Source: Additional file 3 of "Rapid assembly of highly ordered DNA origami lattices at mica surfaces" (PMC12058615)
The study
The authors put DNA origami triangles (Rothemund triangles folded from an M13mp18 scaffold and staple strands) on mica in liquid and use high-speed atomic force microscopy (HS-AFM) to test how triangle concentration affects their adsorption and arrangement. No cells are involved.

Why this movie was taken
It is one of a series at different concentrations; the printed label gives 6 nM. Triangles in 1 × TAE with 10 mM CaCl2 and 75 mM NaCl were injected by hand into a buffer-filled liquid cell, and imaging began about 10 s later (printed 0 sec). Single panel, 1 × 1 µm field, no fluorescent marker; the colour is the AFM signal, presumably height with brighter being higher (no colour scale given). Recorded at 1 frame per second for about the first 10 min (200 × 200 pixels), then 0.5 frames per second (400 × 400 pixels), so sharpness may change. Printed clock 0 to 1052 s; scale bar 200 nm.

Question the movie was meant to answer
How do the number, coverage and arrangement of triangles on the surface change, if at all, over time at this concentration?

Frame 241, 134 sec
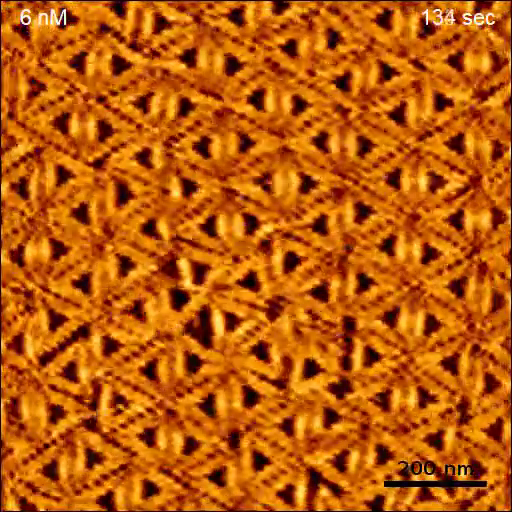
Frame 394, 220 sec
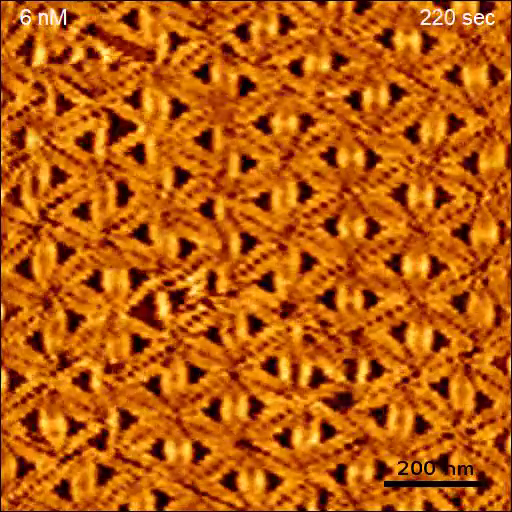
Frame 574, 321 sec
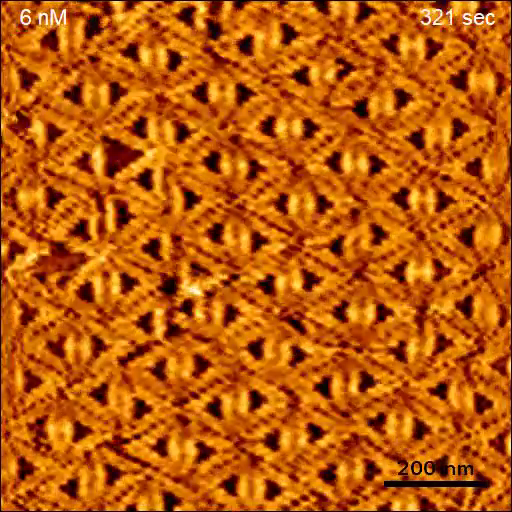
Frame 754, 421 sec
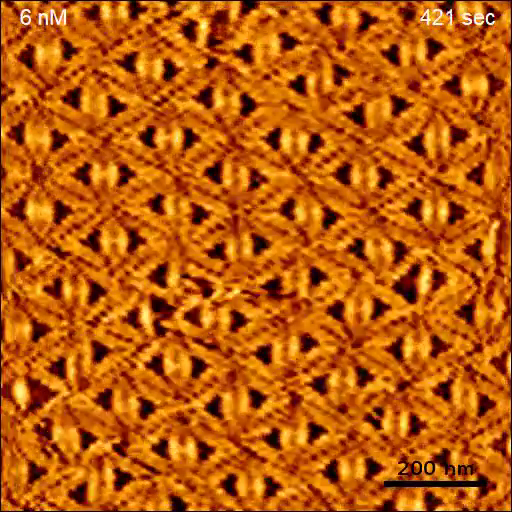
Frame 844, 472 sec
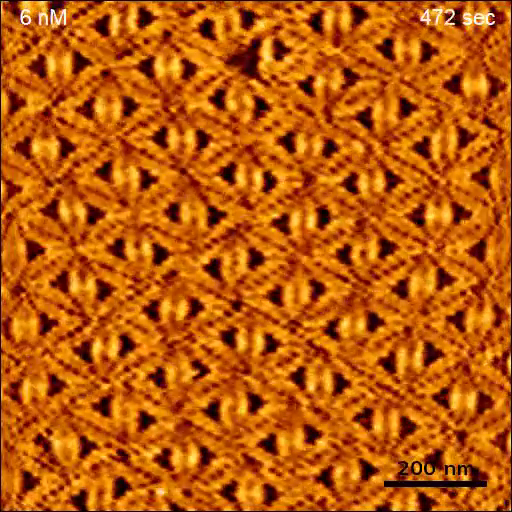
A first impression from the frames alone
A column of slipped pairs runs down to the misfit and disappears with it, like a fault ending at a defect core. Seen: from about 134 s to about 431 s the sheets repeatedly show half-shifted pairs in a column above the misfit, while the pairs on either side face each other more squarely. By 453 s, after the misfit has healed, these pairs face nearly squarely. The notes treat slip and misfit as separate events. Inference: the misfit may be the core of a dislocation-like defect, with the column as its fault, so losing surplus material lets a whole column regain register. Slip also relaxed partly before healing, so crowding strain without a true dislocation could suffice.

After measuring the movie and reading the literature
Slipped DNA triangles outlast their lattice dislocation
In one sheet of packed DNA triangles, two pairs above a flaw were pushed far out of line; at first the flaw behaved like the end of a half-row in a crystal, but that signature was gone about three minutes before the flaw healed, and the pairs slid back in steps rather than all at once.

The claim needed three tests: is the slip real and confined to a column, does it end with the misfit, and is there a dislocation while both exist? Two came out partly against it.

The slip is real but short. In this one event the pair beside the misfit was offset by a median of 38 px and the next by 28 px, but the third by only 6 px, against mostly 5-6 px to the right and far away. Pairs to the left were slipped the opposite way. Offsets that fade within two repeats describe a strain field, not a fault. Quiet pairs in the same scan lines rule out drift.

The slip did not simply end with the misfit. It fell by a third to two fifths near 320-328 s, when triangles were missing on the left. By about 414 s the upper pair was square while the misfit was plainly present. It slipped again near 434 s as the core broke up and was square at about 444 s, with the misfit gone. So the reader's refutation condition is partly met, though the last relaxation did coincide with healing.

The Burgers test splits in time. Early, from about 134 to 255 s, every setting in which both triangle sublattices agreed gave one repeat along the column: 117 of 117, out of 216 tried, with the circuit drawn beyond the slipped pairs. From about 267 to 312 s the agreeing settings gave zero: 61 of 61, although the pairs were still slipped by 22-29 px and the misfit remained. Between about 323 and 401 s there was almost no agreement. Just before healing the sum was zero. Afterwards a different vector, (1,0), lay in the region without strong slip. Most early circuits cross nearly ambiguous bonds, and the change happens as one pair passes half a repeat, so relabelling cannot be excluded.

What is seen: two strongly slipped pairs, stepwise and briefly reversed relaxation, and a lattice sum that changes before the misfit heals. What is inferred: an early dislocation (65%), then residual crowding. What is untested: what caused each step, and whether surplus material left.

The other four movies show that slipped pairs are common (20 of 20 windows), but the sequence was not tested there.

The source paper describes annealing after single triangles desorb and shows order over time (Fig. 2), not this event. A review already describes line-defect annealing and stable dislocations in these lattices. What is left is one measured case, with moderate interest.

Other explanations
1. Crowding strain around an extra, damaged or badly placed triangle with no dislocation at any time (0.30). For: zero sum during most of the slip after 478 (61 of 61 agreeing settings), stepwise relaxation with vacancies, opposite slip on the left, ambiguous boundary edges early. Against: (1,-1) in all 117 agreeing early settings and all 15 clean ones in the largest box.
2. Stacking fault ending at a partial dislocation, the reader's picture (0.04). For: B near half a repeat. Against: offset falls to 6 px within two repeats, where a fault would stay constant.
3. Scan drift or image artefact (0.01). Against: right-hand pairs in the same scan lines show mostly 5-6 px.
Tip pushing is a possible driver in every account; the paper warns of it and it was not testable here.

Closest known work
PMC9853508 (review; passages opened). It reports Kielar et al. 2018: HS-AFM of triangle lattices, a line defect that forms and anneals by concerted rearrangement of many triangles, and "2D screw-like dislocations" almost impossible to anneal; and Xin et al. 2020: misfitting rectangles expelled by lateral lattice strain. Same: dislocations, line-defect annealing, strain and vacancies aiding repair. Left as new: a Burgers sum and timed slip around one core, with the sum lost before the misfit heals. The Kielar and Xin originals were not opened.
PMC12058615 (source, opened): general annealing statement only.
PMC4560778, PMC9268156, PMC8252642: search openings only, not opened.
A Burgers-vector search returned no case in a DNA origami lattice among the openings shown; that is not proof of absence.

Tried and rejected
My first reading, that the dislocation lasted until the misfit healed, is withdrawn: frames 478-558 give (0,0), not merely an ambiguous result.
The first single-setting count was 8 of 12 early windows for (1,-1), with one window (0,0) on both sublattices, replaced by the varied-setting test.
In the coarser field scan agreement was sparse: (1,-1) in 4 of 12 early windows at the misfit box, but also 2 of 12 in a box that excludes the misfit, and (0,-1) in 2 of 12 elsewhere. In a check, control centres gave non-zero sums too, e.g. 41 of 84 agreeing early settings at c3 and 23 of 63 at c1, so other defects exist and the misfit is not unique.
Lifted circuits: all 5 synthetic dislocations stayed open, and most misfit windows too, so this method is weak support only; where early misfit circuits closed (4 windows) they gave (1,-1).
Template-only detection counted vertex shadows; discarded. Image phase analysis gave vortices everywhere; hole-phase analysis depended on smoothing.
Glide of the late (1,0) dislocation into the column was suggested by a check but not tracked.

